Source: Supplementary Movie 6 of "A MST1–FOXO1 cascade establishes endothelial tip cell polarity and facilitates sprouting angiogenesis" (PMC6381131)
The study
The authors delete the kinase MST1 or the transcription factor FOXO1 in mouse blood-vessel endothelium, or knock them down in cultured human umbilical vein endothelial cells (HUVECs), and study vessel sprouting and cell behaviour.

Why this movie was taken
It belongs to a set of scratch-wound movies in which single cells are followed with CellTracker software. Here HUVECs were transfected with siRNA against FOXO1 (printed label siFOXO1); companion movies appear to show control and MST1 siRNA. A confluent layer was scratched with a pipette tip; the cell-free gap is on the right. One panel, phase contrast, no fluorescent marker. Coloured squares mark tracked cells and coloured dotted lines their paths; these are software overlays. The methods give one image every 10 min for 15 h, but the file has 74 frames, so its exact interval and span are uncertain. No clock or scale bar is visible; the original images were 0.93 µm per pixel, but this file may be cropped or rescaled.

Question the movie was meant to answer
How do individual FOXO1-depleted endothelial cells look and move after a scratch, in speed, path and direction relative to the gap?

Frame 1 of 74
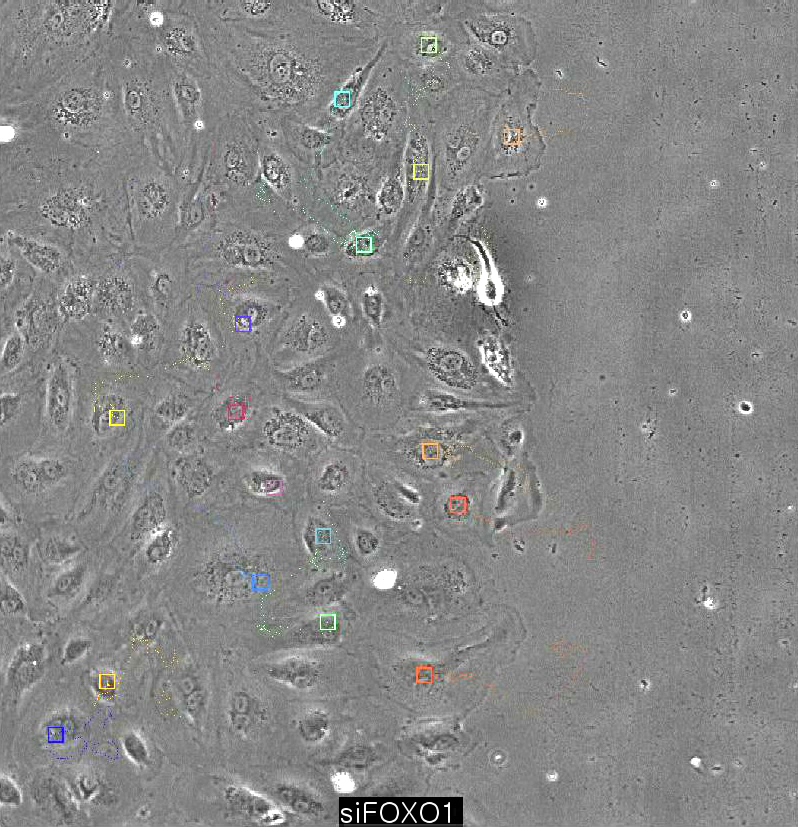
This is a sheet of human umbilical vein endothelial cells, which normally line a vessel as a flat layer joined by VE-cadherin junctions. When a scratch removes their neighbours, cells at the free edge typically lose contact inhibition, activate Rac and push actin-rich lamellipodia into the gap. They turn their polarity toward it, and junctions pass pulling and direction cues to the rows behind. FOXO1 is a transcription factor that growth-factor signalling through Akt keeps out of the nucleus; in other cell types MST1 can phosphorylate it and favour its nuclear activity. The experiment asks whether cells depleted of FOXO1 still move fast, straight and toward the gap.

At this point the wound is open, and the sheet behind it is nearly continuous, with flat polygonal and spindle-shaped cells whose granular cytoplasm surrounds a clear nucleus. Several edge cells have already spread thin lamellae with ruffled margins onto the bare surface, so depletion has not abolished protrusion. One contracted, refractile cell at the margin was probably damaged by the tip; scattered bright round bodies are probably dying or detached cells, though some could be mitotic.

The dotted paths already extend away from the cells, so they probably show whole tracks, not movement completed by now.

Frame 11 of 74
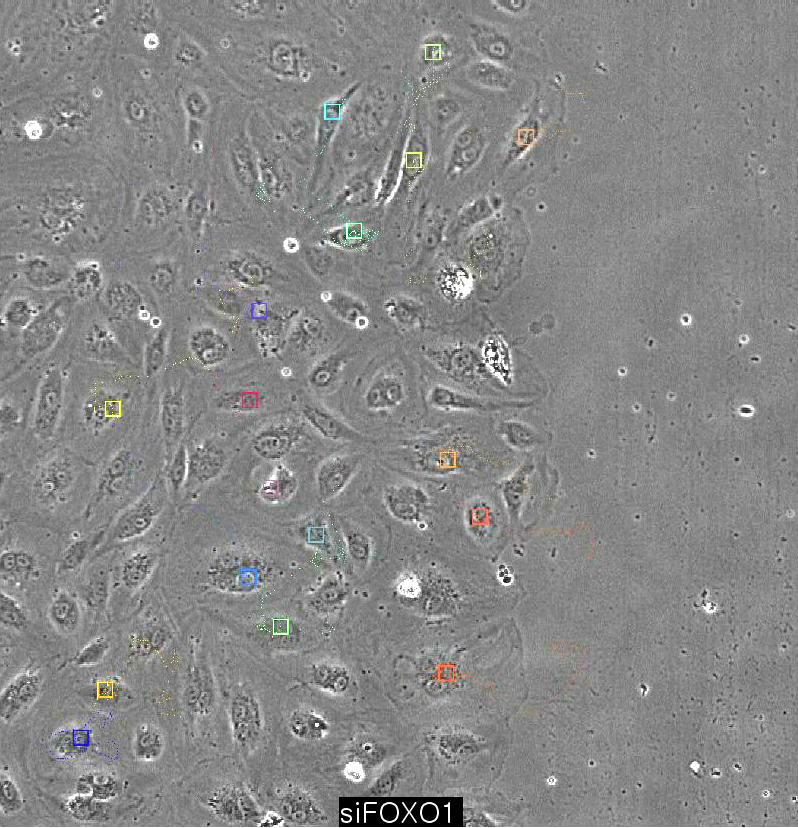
Depletion of FOXO1 leaves the front cells able to polarise and move into the wound, and a cell inside the sheet able to divide. All four tracked cells at or just behind the margin shift their bodies toward the gap, while the margin itself gains less ground and hardly moves ahead of the lowest one. They are thus probably drawing nucleus and cytoplasm into lamellae already spread, by adhesion-anchored actomyosin traction and rear release. The uppermost has narrowed into a spindle behind its thin lamella.

Mid-sheet, a tracked flat cell rounds up into a bright sphere by frame 7 and within two images gives way to two flattening cells lying side by side, almost certainly the two daughters of a mitosis. Its marker comes to rest between them.

Among the other followers direction is mixed. The longest marker step points away from the gap, but it overstates that cell's travel, because the cell mainly pulls in its gapward end. Guidance therefore looks strongest at the free edge, although without the control this cannot be credited to FOXO1 loss.

The refractile marginal cell abruptly loses its brightness by frame 7, and a flat, granular cell with a spiky edge lies there, so it has probably respread.

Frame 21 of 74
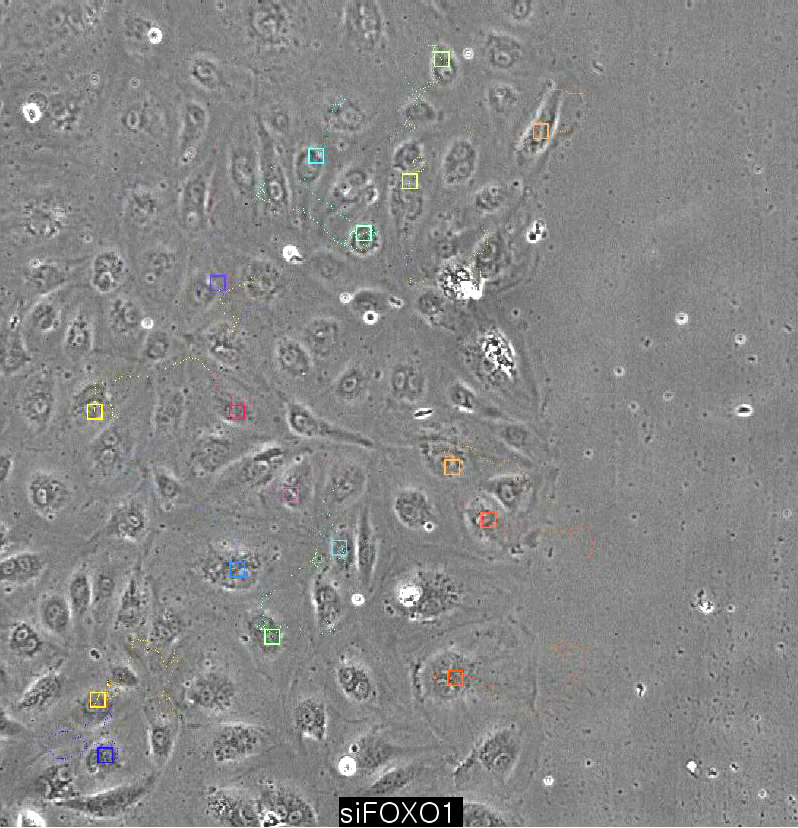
The front cells keep their polarity toward the wound but advance slowly. All four tracked there again move gapward, the uppermost spindle furthest, while the margin gains little ground except ahead of that spindle and where the lowest cell's broad lamella edges forward. Protrusion is probably renewed only about as fast as the bodies can be hauled in.

Behind them, cells migrate in bursts and change shape within the intact sheet. One of the two longest steps points away from the gap and belongs to a daughter of the recent division: the marker leaves the space between the sisters and settles on the daughter farther from the wound, which then creeps on, while its sister moves off the other way. Separation after division, rather than reversed guidance, explains much of this step. Closer to the front, a narrow spindle shifts mainly parallel to the wound, along its long axis, and becomes compact; two bright, parallel spindles beside it also flatten. Loss of an adhesion at one end, followed by respreading, would produce both changes.

Confluent endothelial cells commonly shuffle like this, so the followers' mixed directions may reflect weak transmission of the edge cue, not necessarily an effect of FOXO1 loss.

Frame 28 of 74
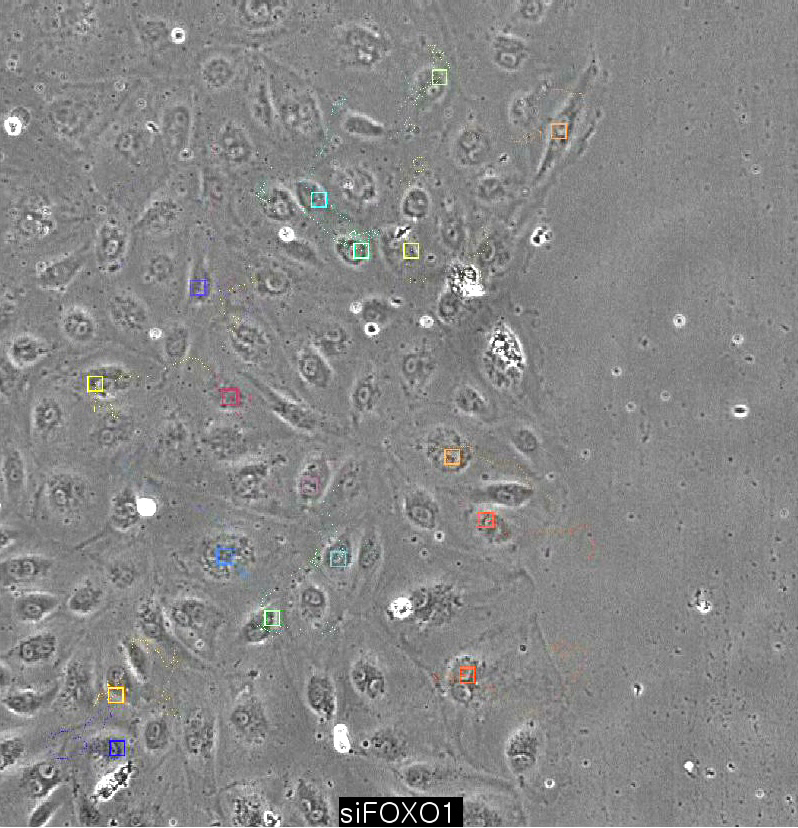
The free edge no longer advances as one. The uppermost spindle still moves into the wound and stretches obliquely behind a new lamella, while the lowest tracked front cell pushes its broad lamella well ahead and its body follows more slowly. The two tracked cells between them make almost no gapward progress, which weakens my earlier picture of four cells advancing together. Traction there may be balanced by pull from neighbours through junctions.

Behind the upper margin, several tracked cells drift along the wound in the same direction. The longest marker step is partly bookkeeping: the marker begins between two overlapping cells and settles on the one that slides farther, while the other lags. The shared drift still suggests local streaming through mechanical coupling rather than guidance toward the gap.

Deep in the sheet, two spindle cells abruptly contract in place into bright, irregular bodies, leaving no flat cell beneath; one then becomes compact and round, the other stays shrunken and granular. Shrinkage with blebbing makes apoptosis likely, but mitotic rounding is possible for the round one, since neither has yet divided or detached. Neither can be attributed to FOXO1 loss from this movie alone.

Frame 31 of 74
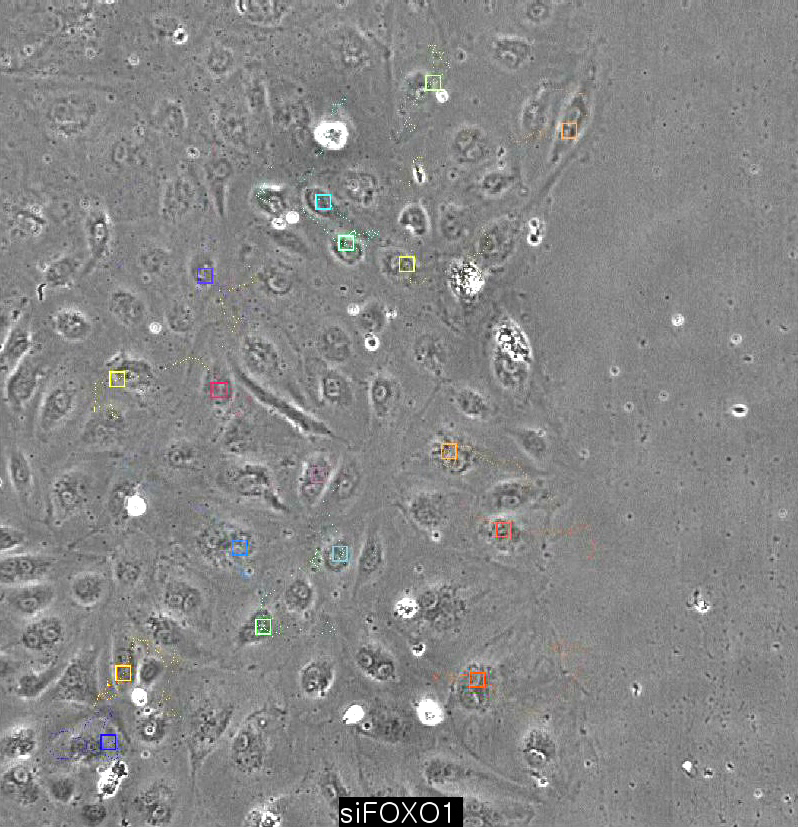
The stall at the free edge is partly released. One of the two stationary middle front cells now moves steadily into the wound, while its neighbour drifts slightly back. The lowest front cell draws its body a little further in, and the margin over most of the edge moves up by a similar small amount, so protrusion is still being renewed. The uppermost spindle creeps gapward and flattens so that its nucleus shows, probably as new adhesions spread it. Adjacent FOXO1-depleted cells thus start and stop independently.

The longest steps belong to two cells deep in the sheet, one heading gapward and the other along the wound, so distance from the edge does not by itself limit speed. Mid-sheet, a spindle thins and lengthens from both ends with little net travel, as expected if opposing adhesions stretch it.

A spindle near the upper margin disappears as a large bright sphere appears nearby. It may have rounded for mitosis or be detaching, but other spheres seen only briefly are probably drifting cells, so I would not count them as deaths. The earlier rounded cell has still not divided.

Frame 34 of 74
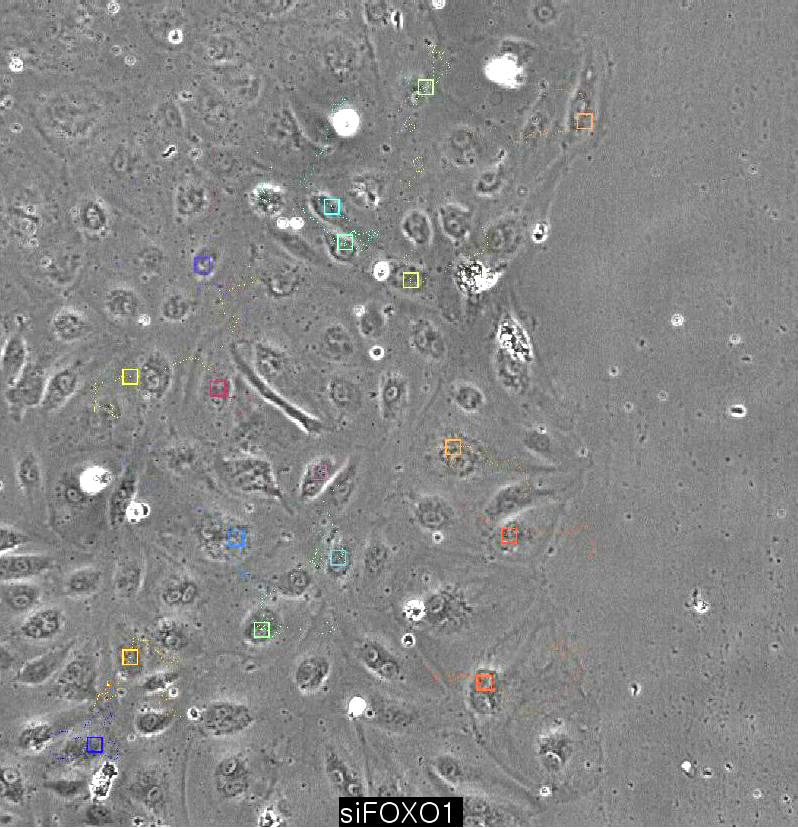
The free edge is moving together again, though at uneven speeds. The uppermost FOXO1-depleted spindle makes the longest gapward step and swings nearly parallel to the margin, still trailing a long process. This suggests its rear adhesions release more slowly than the front pulls. The other three tracked front cells creep gapward, including the one that had slipped back, so that reversal was temporary. An untracked neighbour lengthens toward the gap, and the margin before these three cells gains about as much as their bodies or more, so lamellae are still being extended.

Behind them, the sheet remains motile without a shared heading. The longest followers' steps run mainly along the wound, but in opposite directions; one deep cell goes gapward and another backward, while several barely move. This argues against one coherent stream carrying the followers.

The large sphere behind the upper margin changes from irregular to smooth and shifts slightly, but does not divide. It is probably loosely attached, either dying or in prolonged mitotic rounding. Other spheres come and go between images, which supports drifting cells.

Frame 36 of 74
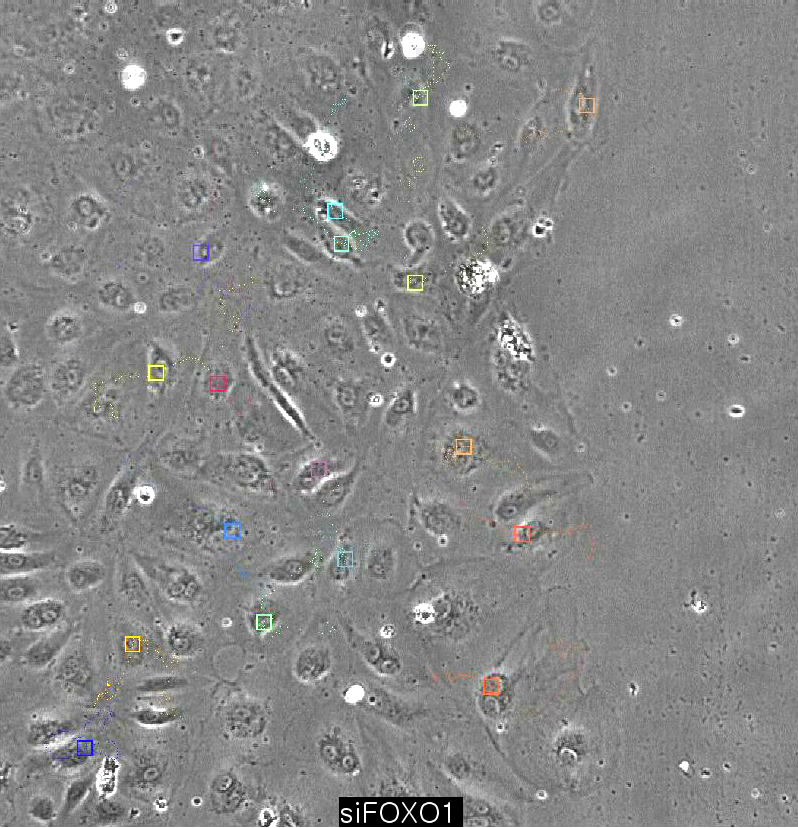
The FOXO1-depleted front cells keep drawing their bodies forward, with the margin edging ahead by a smaller amount. The lower three tracked there each move gapward by a similar short step, and an untracked cell beside the lowest does too. The uppermost spindle instead slides along the wound edge, so alignment has turned its motion parallel to the gap, probably along its own long axis.

Followers mostly shuffle along the wound or stay put. The longest marker step, gapward and deep in the sheet, overstates that cell's motion, because its nucleus hardly shifts while the marker moves onto it. Mid-sheet, the long spindle becomes thinner and steeper as its lower end tapers, as if one anchorage were remodelling.

The large sphere behind the upper margin jumps away and partly back, too far for an anchored mitotic cell. I now favour a detached, probably dying cell, or different drifting cells. Deep in the sheet, the bright round body that arose from a contracted spindle dims and shrinks without leaving daughters, favouring death over division.

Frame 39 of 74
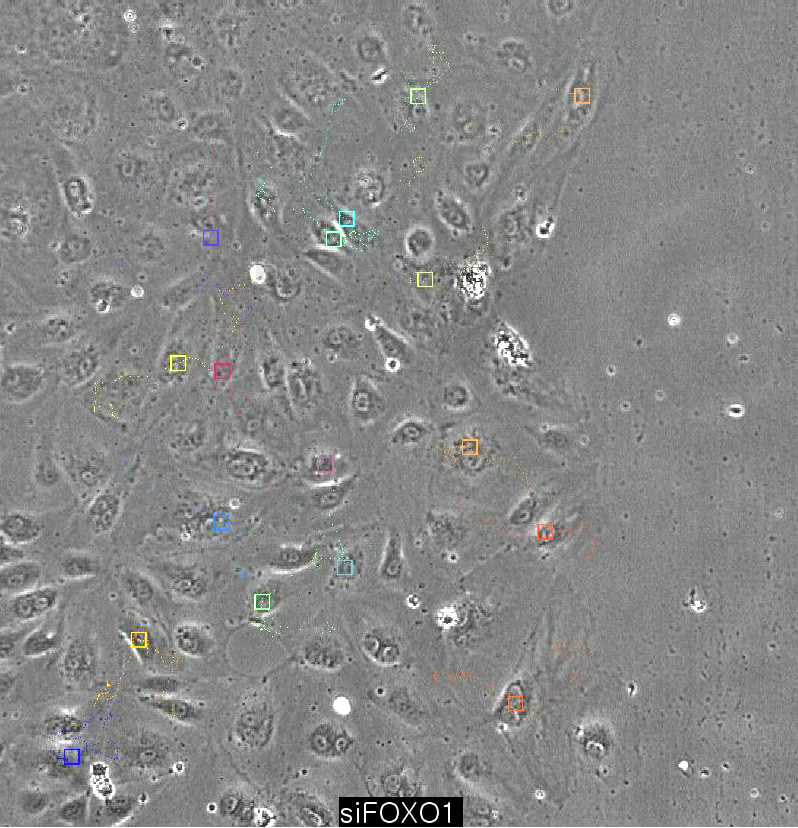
The FOXO1-depleted edge cells move gapward together with their lamellae, and two move well. The second-lowest tracked cell advances steadily, and the margin ahead of it gains about as much. The lowest hardly moves and then speeds up and narrows as the thin oblique process beside it is lost from view. That stick-then-slip pattern suggests adhesions held until contractile tension released them. Its untracked neighbour also moves gapward. The uppermost spindle still slides along the wound edge.

Mid-sheet, the long, thin spindle shortens, widens and becomes a flat cell with a visible nucleus. One anchorage probably let go, allowing it to respread, so its elongation was reversible. One follower moves persistently gapward, another goes backward, and two adjacent cells slide in opposite directions along their bright shared border, again without a common heading.

The large sphere behind the upper margin and several others disappear without visible daughters, strengthening the case for detached, drifting cells over mitosis.

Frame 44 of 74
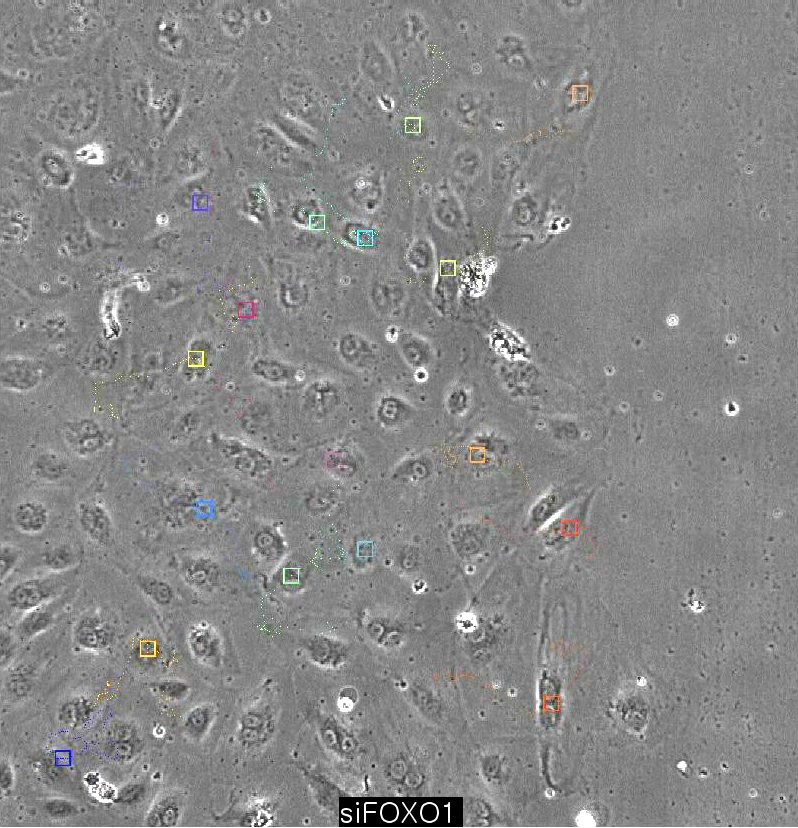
The lower FOXO1-depleted front cells keep hauling their bodies into the wound, but traction along the edge reshapes one of them. The lowest tracked cell moves steadily gapward while drawing out into a long, thin spindle parallel to the margin, so adhesions at its two ends probably hold it taut as its body shifts sideways. Its untracked neighbour and the tracked cell above also advance; the latter stays beside an untracked partner along a brightening border, perhaps a thickened, tensed contact. The uppermost front cell stalls. Here the bodies advance faster than the margin, so they are catching up with their own lamellae.

Followers become more active, with several moving gapward, some obliquely. The longest step, mid-sheet, runs mainly along the wound: that cell waits, accelerates, then slows, probably as its body follows an extended process. Another follower nearer the margin travels along the wound the opposite way. The two cells sliding along their bright border lose that border and separate, so their contact was transient. Follower motility thus persists without a shared heading.

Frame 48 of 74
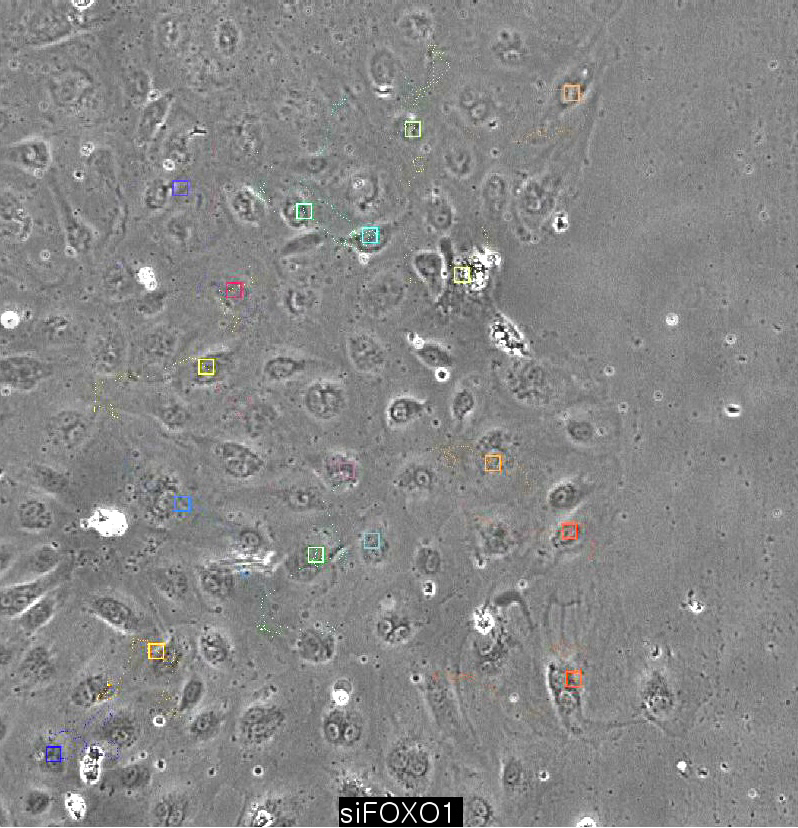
The tautest FOXO1-depleted front cell releases its hold along the wound edge and respreads. The lowest tracked cell is still a long spindle at first, then its lower end pulls in and it becomes a shorter, broader cell with a ridged lamella, its body moving gapward and somewhat along the edge. Loss of one anchorage probably freed contractile tension, as in the mid-sheet spindle earlier.

The second-lowest front cell stalls, and the bright border with its partner fades as a gap opens between them. That contact was therefore transient, or one cell merely overlapped the other. The tracked cell above advances; the uppermost slips slightly back.

Among followers, one cell moves obliquely gapward while its untracked neighbour goes backward, their bright shared border briefly drawing into a thin process. Several others also retreat.

A bright elongated body appears over successive cells that remain intact beneath, so it is probably drifting. Late in the interval a different event occurs deep in the sheet: a well-spread cell contracts in place into a bright, irregular body, with granular remnants where its margin had been. Rounding of an attached cell, probably toward death though mitosis is not excluded, fits this better than floating material.

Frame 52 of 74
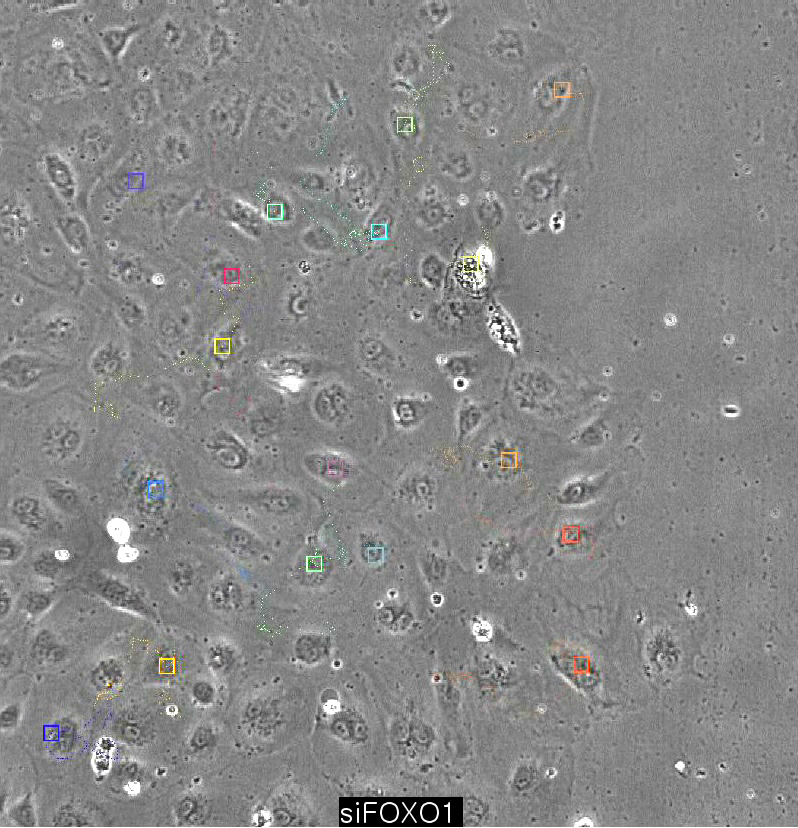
The edge cells now move as much by releasing old attachments as by pushing forward. The uppermost FOXO1-depleted spindle slips slightly back and respreads into a broad, flat cell with a visible nucleus, so its elongation was reversible too. The lowest tracked cell creeps gapward and along the wound. Its untracked neighbour makes a much larger slide along the wound the same way, fastest in the middle of the interval, as its trailing process shortens; rear detachment may have helped. The third tracked cell up advances, while the second-lowest stays stalled.

Mid-sheet, several neighbours retreat from the gap together, one untracked cell stretching into a spindle as it goes. Another follower waits, then steps back against its neighbour. Local junctional pull probably outweighs the edge cue here.

Deep in the sheet, an irregular bright body becomes a smooth sphere, then two unequal, touching ones. Division is possible, but neither has spread, so a fragmenting dying cell or a drifting sphere that lodged there remains likely.

